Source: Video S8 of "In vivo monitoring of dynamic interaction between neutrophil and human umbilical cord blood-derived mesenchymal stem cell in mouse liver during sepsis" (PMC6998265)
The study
The authors inject human umbilical cord blood-derived mesenchymal stem cells (hUCB-MSCs) into a mouse tail vein, give lipopolysaccharide (LPS) intraperitoneally 24 h later to induce sepsis, and use two-photon intravital imaging of the liver in the anaesthetised animal to watch how host cells and the injected cells behave.

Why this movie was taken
It is one of several close-up views of neutrophils and hUCB-MSCs in the inflamed liver of a LysM-GFP+/- mouse, imaged about 6 h after LPS (0.5 mg/kg) and 30 h after the hUCB-MSCs. Green: neutrophils (endogenous GFP). Red: hUCB-MSCs labelled with CellTracker CMTPX before injection. Single panel. The methods give image stacks with 1 µm steps at a depth of 40 µm, taken every 60 s; the printed clock runs from 00:00:00 to 00:29:00 (29 min). Scale bar 10 µm.

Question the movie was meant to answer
How do individual neutrophils behave around hUCB-MSC material in the inflamed liver, and how do the green and red signals move relative to each other over time?

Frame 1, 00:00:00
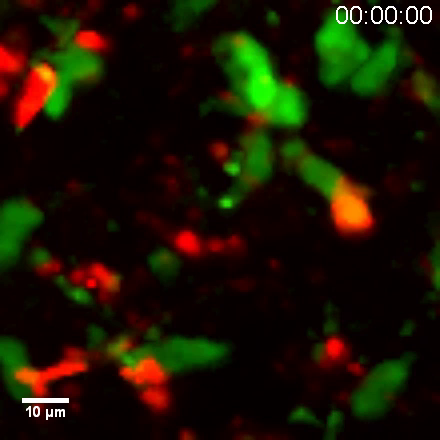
The field is a patch of inflamed liver about 95 µm wide, where unlabelled hepatocyte plates, probably filling much of the dark space, are threaded by narrow blood sinusoids. LPS activates Kupffer cells and endothelium, and in other work this makes neutrophils arrest and crawl in sinusoids, where they probe and engulf particles. The LysM-GFP cells are taken here as neutrophils, though this reporter can also mark monocytes and macrophages more weakly. CMTPX marks stem-cell cytoplasm, but it follows the dye's fate and does not prove that a cell is alive.

Neutrophils are already abundant, and many are elongated, roughly 10–15 µm long, as expected of cells polarised or squeezed in sinusoids. Several sit close together in the upper part of the field. The stem-cell material is mostly beads, clumps and rods from about 2 to 15 µm, smaller than typical intact MSCs, so much of it is probably fragments, some perhaps already inside unlabelled phagocytes.

Neutrophils abut many of these pieces. One elongated cell ends in a body about 9 µm across where GFP and CMTPX overlap, which could mean uptake, tight contact, or cells stacked in depth. If the two signals travel together, carriage by neutrophils becomes more likely; if neutrophils slide past, contact was transient.

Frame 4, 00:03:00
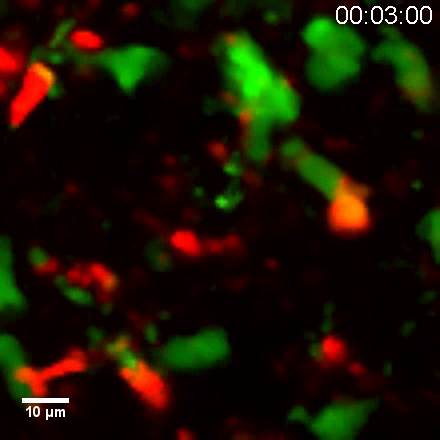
Neutrophils are crawling through the inflamed tissue while most stem-cell material stays where it lodged, so several of the contacts seen at the start were transient. The neutrophil beside the large CMTPX rod withdraws the lobe lying along it within the first minute and has moved about 14 µm by 3 min, nearly 5 µm/min, with its rear tapering behind it. This fits amoeboid crawling, probably along a sinusoid, with actin pushing the front and myosin contracting the rear. The rod stays behind, and its cap of mixed GFP and CMTPX signal persists, so that overlap did not depend on the departing cell's main body; a resident LysM-positive phagocyte or retained neutrophil material could explain it.

Near the lower clump, another neutrophil pulls in its rear and loosens its contact, leaving the CMTPX there. Another neutrophil, far from any large piece, travels about 12 µm in the same time. The cell with the double-labelled end barely moves, so uptake and tight contact remain unresolved.

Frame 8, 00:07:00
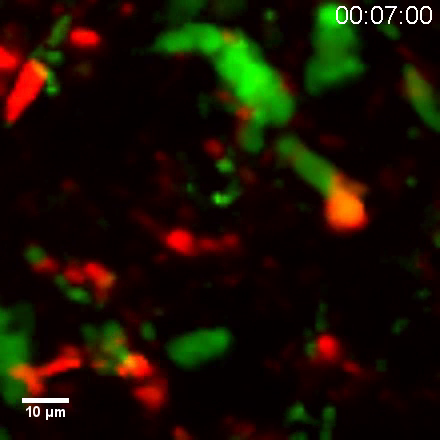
Neutrophils are regrouping: they leave some stem-cell material and collect beside neighbours or other pieces. The cell that left the large CMTPX rod stretches out, and by 5 min its front meets the bright upper cluster, where it remains with a tapering tail. Neutrophils in other tissues recruit one another with leukotriene B4 (PMC7372224); that could act here, though a shared sinusoid could also funnel them together. Another cell crawls along the edge of the field to join one beside the branched CMTPX piece.

At the lower clump, the neighbouring neutrophil advances a few micrometres, then backs away. Meanwhile a dimmer GFP-positive body, probably another neutrophil coming into view, spreads there from 5 min with a small CMTPX speck inside its outline. The CMTPX rod becomes two lumps, the nearer overlapping GFP. Phagocytes may be pulling it apart, although rotation or a depth shift could look similar.

A neutrophil near the upper edge slides past a faint mixed-signal spot that stays put, arguing against cargo. The double-labelled cell remains parked, so uptake there is still unresolved.

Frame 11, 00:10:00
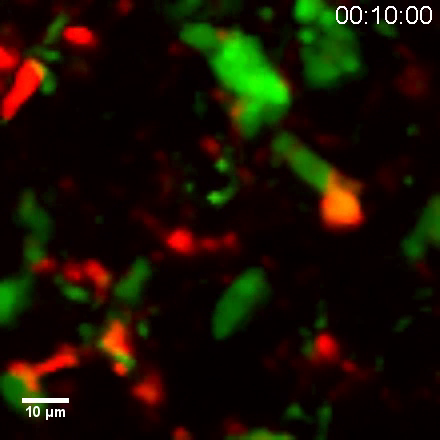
A neutrophil at the lower clump now appears to tug stem-cell material without carrying it off. Between 7 and 8 min a compact GFP-positive body emerges from the diffuse signal there, while the nearer CMTPX lump, overlapping GFP, shifts about 5 µm the same way. The neutrophil's front then advances about 5 µm more, trailing a faint GFP link, but the lump stays put and keeps its length of about 7 µm. A small CMTPX bead becomes separate from it, with a GFP sliver between the two. This fits a pull through adhesion to an actomyosin-driven cell that the load, or its anchorage, now resists, though some lasting GFP may belong to another phagocyte.

Other neutrophils leave empty-handed. The one beside this clump crawls away at about 4 µm/min. The mixed-signal cell at the far edge disappears from view, yet faint CMTPX remains. At the branched piece, one neutrophil separates from its neighbour, which keeps its contact.

In the upper cluster, the recent arrival draws in its tail, suggesting arrest or tighter packing. The double-labelled cell remains parked.

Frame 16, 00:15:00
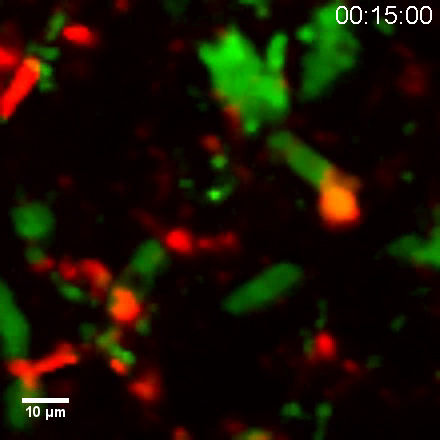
A neutrophil at the lower clump now carries stem-cell material away, so the earlier tug has become transport. The cell's front first draws back toward the lump by 11–12 min, while the lump itself begins to creep forward, about 4 µm from 11 to 13 min. By 13 min the lump has parted from the GFP sliver and small bead, which stay put. The neutrophil then extends forward again, and the lump, 6–7 µm across, follows in its rear, covering roughly 5 µm in the next two minutes. GFP lies over the lump as well as around it, whereas lodged CMTPX beads with no cell nearby show almost none. This joint movement makes chance overlap in depth unlikely. The cargo is probably engulfed or firmly held at the trailing uropod; which one is not resolved.

Elsewhere, a neutrophil free of obvious cargo bends and re-extends along a new axis while keeping its length of about 15–17 µm, showing repolarisation. Another stretches to the branched CMTPX piece, where GFP overlap fades as the resident neutrophil's contact loosens. The upper cluster puts out a finger-like extension, so its cells are still active. The double-labelled cell stays parked, with its overlap unchanged.

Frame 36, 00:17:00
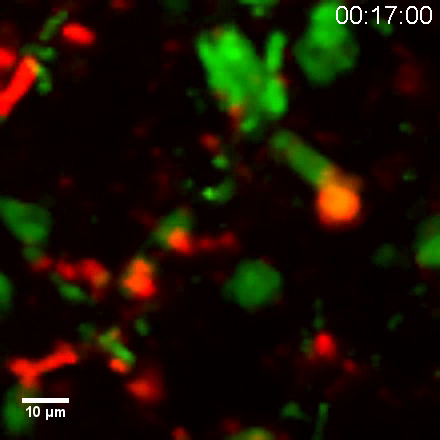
The carrier neutrophil keeps hauling its stem-cell cargo, with its front pulling slightly ahead of the load. The CMTPX lump advances about 6–7 µm in two minutes, in a rim of GFP, while the leading body travels about 8 µm. The GFP between them narrows to a dim waist, yet the lump itself hardly lengthens, so the cell is stretching more than its cargo. The waist could be a drawn-out part of one cell, for instance around a GFP-poor nucleus or vacuole; cargo in a second GFP-positive cell following the first is also possible. The front slides onto the next CMTPX bead, which overlaps GFP but stays put, so this is contact so far, not capture.

Other neutrophils change shape or leave. The cargo-free cell rounds up from about 17 to 11 µm, probably losing polarity before choosing a new direction. One at the far edge withdraws its long extension, leaving a faint GFP spot. The visitor to the branched CMTPX piece departs without taking it. The double-labelled cell remains parked, so carriage is still the exception here.

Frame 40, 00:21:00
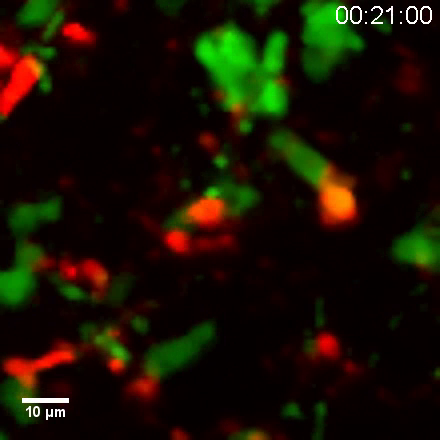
The carrier neutrophil now brings its load with it: the CMTPX lump travels about 20 µm in four minutes, at a steady 5 µm/min or so, and closes the gap behind the leading body. From 18 min one continuous GFP outline 20–25 µm long encloses the lump, with a tail behind it and cell body ahead. A GFP-dark spot, perhaps the nucleus or an unlabelled vacuole, lies ringed by GFP just ahead of the lump and moves with it. Cargo inside one crawling neutrophil, probably in a phagosome, therefore looks more likely than a lump dangling from its rear, although wrapping by two cells in file is not excluded. The lump seems to merge with the next CMTPX bead at 19–20 min, but by 21 min it has passed and the bead remains, so that contact was not capture. The front meanwhile turns onto a new course.

The rounded cargo-free neutrophil repolarises within a minute or two, elongates and crawls about 23 µm, its broad front reaching another CMTPX piece. Other neutrophils enter at the edges, so traffic continues. The double-labelled cell stays parked.

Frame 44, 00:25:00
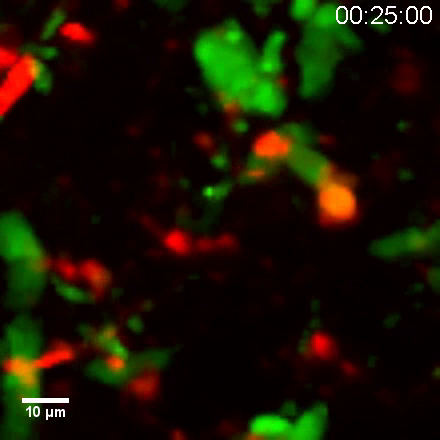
The carrier neutrophil takes its cargo up to another GFP-positive cell: the CMTPX lump travels another 20 µm or so, slowing to about 4 µm/min while the front bends round at 22–24 min, then speeding up to about 7 µm/min. By 24 min the front meets the free end of the double-labelled cell, and a minute later the lump lies beside it. This looks like contact, with no visible cargo transfer. A smaller CMTPX piece becomes distinct behind the lump at 23 min and follows it inside the GFP-positive tail. Two pieces moving together strengthen the case for engulfed cargo, perhaps in separate phagosomes or splitting from one load.

The cargo-free neutrophil instead bends and threads between two CMTPX pieces, leaving both in place. At the tissue edge, neutrophils line up, probably along a sinusoid, and one overlaps the branched piece again without moving it. A bright, two-lobed GFP-positive body, one neutrophil or two, comes into view at another edge from 24 min. The double-labelled cell remains parked despite the encounter.

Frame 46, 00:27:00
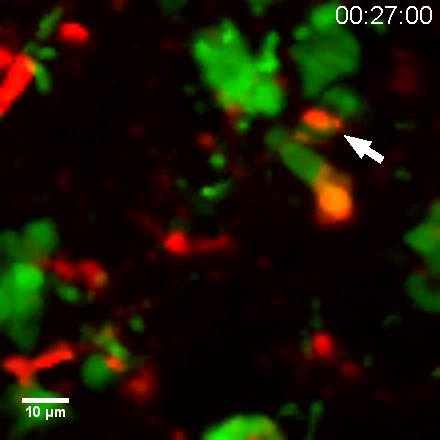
The carrier neutrophil passes the double-labelled cell and takes its load along, so that meeting was a passing contact. The CMTPX lump advances about 11 µm in two minutes, at a steady 5–6 µm/min. The smaller piece follows 5–7 µm behind along the same bent path, within GFP-positive cytoplasm that extends ahead of and behind the load. Continued co-movement around a neighbour favours engulfed cargo over loose attachment, though two cells in file remain possible. The parked cell keeps its overlap, so transfer is not evident. The carrier's front now abuts another neutrophil, which has spread broadly.

Elsewhere, contacts still end without capture. Neutrophils clear the branched CMTPX piece, leaving it bare and in place, while others crowd together nearby. The cargo-free neutrophil retracts from about 17 to 8 µm and rounds up beside the pieces it had threaded between, probably losing polarity again.

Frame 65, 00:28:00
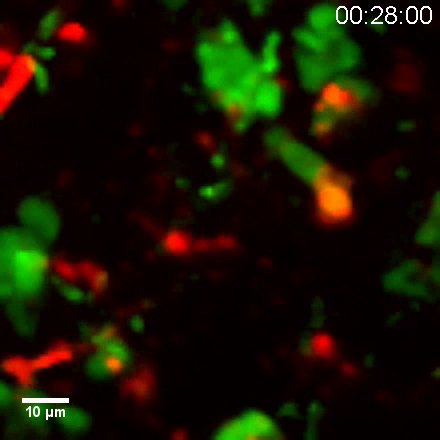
The carrier neutrophil is drawing its load up behind a front that has nearly stalled against the broadly spread neutrophil. In one minute the larger CMTPX lump advances about 6 µm into the place the leading body held, while GFP-positive cytoplasm extends only slightly beyond it. The trailing CMTPX now shows as two small specks about 5 µm apart, one close to the lump and one near the tail tip, so the smaller load may be breaking up or a second speck may have come into view. The whole unit clears the parked double-labelled cell and a gap opens between them. That parked cell keeps its shape and overlap, which argues again against transfer. With lump, specks and GFP now in one compact body, cargo inside a single cell looks more likely than two cells in file, although the neighbour's overlap in depth blurs the front.

The rounded cargo-free neutrophil shifts onto the small CMTPX piece beside it, and GFP now surrounds that piece, which stays put. This may be early uptake, or only a cell lying over it. Neutrophils at the tissue edges keep crawling and reshaping, and the branched piece remains in place.

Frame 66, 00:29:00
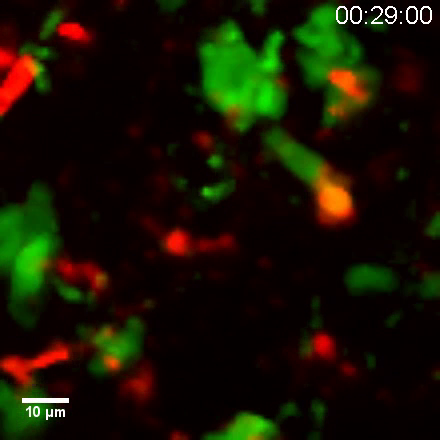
The carrier neutrophil is bunching up against its spread neighbour as its rear keeps closing on a slowed front. The larger CMTPX lump slows to about 3–4 µm in this minute and lengthens from about 6 to 9 µm. The small trailing CMTPX now lies mainly in one place 6–7 µm behind it, with only a faint speck at the tail; which earlier speck is which cannot be told. GFP surrounds the lump and the main trailing piece and its trailing edge draws in, as expected if rear contraction continues against a blocked or turning front. This supports cargo within one cell, without excluding close wrapping.

The rounded cargo-free neutrophil repolarises, extending away from the small CMTPX piece, which stays under its rear; uptake there remains unproven. Another neutrophil, apparently the one from the far edge, moves inward about 8 µm, compact and without visible cargo.

The double-labelled cell ends as it began, parked and unresolved. Across 29 minutes, most neutrophils touch stem-cell material and leave it, while one clearly transports it. Whether that material came from living or dead stem cells cannot be told from CMTPX.

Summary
In this LPS-inflamed liver, LysM-GFP cells, taken as neutrophils, crawl amoeboid-fashion, probably along sinusoids. They extend a front, contract the rear, and sometimes round up before repolarising. CMTPX-labelled stem-cell material lies mostly as lodged pieces. From 0 to 7 min neutrophils touch pieces and leave them. At 7–8 min a CMTPX lump at the lower clump shifts about 5 µm with a neutrophil, then stays put to 10 min while the cell's front moves on. The lump creeps forward from about 11 min, and by 13 min it has separated from a small bead and GFP sliver that stay behind. It then travels with the cell at 2–7 µm/min, about 5 µm/min for most of its route, ending about 75 µm from where it lay. A second, smaller piece is distinct behind it from 23 min and appears as two specks at 28 min. The carrier passes a parked double-labelled cell at 24–28 min and bunches up against a spread neutrophil by 29 min. Meanwhile a cargo-free neutrophil crosses the field, rounds up at 27 min and overlaps a small bead without clearly capturing it.

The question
The movie answers this partly. Most neutrophils make transient contacts, and most CMTPX material stays put: the large rod and branched piece remain in place from 0 to 29 min. One load clearly moves with GFP-positive cytoplasm, as the 13, 16 and 27 (both arrowed) and 29 min frames show. Sustained co-movement through bends, inside one continuous GFP outline with cytoplasm ahead of and behind the load, makes chance overlap very unlikely and favours engulfment by one neutrophil. Tight surface attachment or two cells in file are not excluded, because the movie shows no depth view or membrane marker. Overlap alone proves little: a lodged bead also gains GFP while the carrier passes it, then loses it. Nor does the movie show whether the material was alive, or what the contacts do to inflammation.

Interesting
1. The loaded carrier crawls about as fast as unloaded neighbours on the move (roughly 5 µm/min) and slows among other neutrophils. Neutrophils may redistribute stem-cell material, but slowing there could be chance. I am fairly sure of the speed, unsure of any attraction. Tracking many laden and unladen cells, with and without leukotriene B4 receptor blockade, would test it.

2. Neutrophils repeatedly visit the branched piece yet leave it, while another lump is taken. Fixed pieces may be anchored, lack "eat-me" signals, or already sit inside Kupffer cells. The difference is clear, the cause a guess. F4/80, annexin V and vessel labelling would separate these.

3. The double-labelled cell holds its place and overlap for 29 minutes. It could be a neutrophil arrested after uptake, a LysM-positive macrophage, or two cells in contact. I am confident only that it stays put. Ly6G and F4/80 labelling, orthogonal views and longer imaging would help.

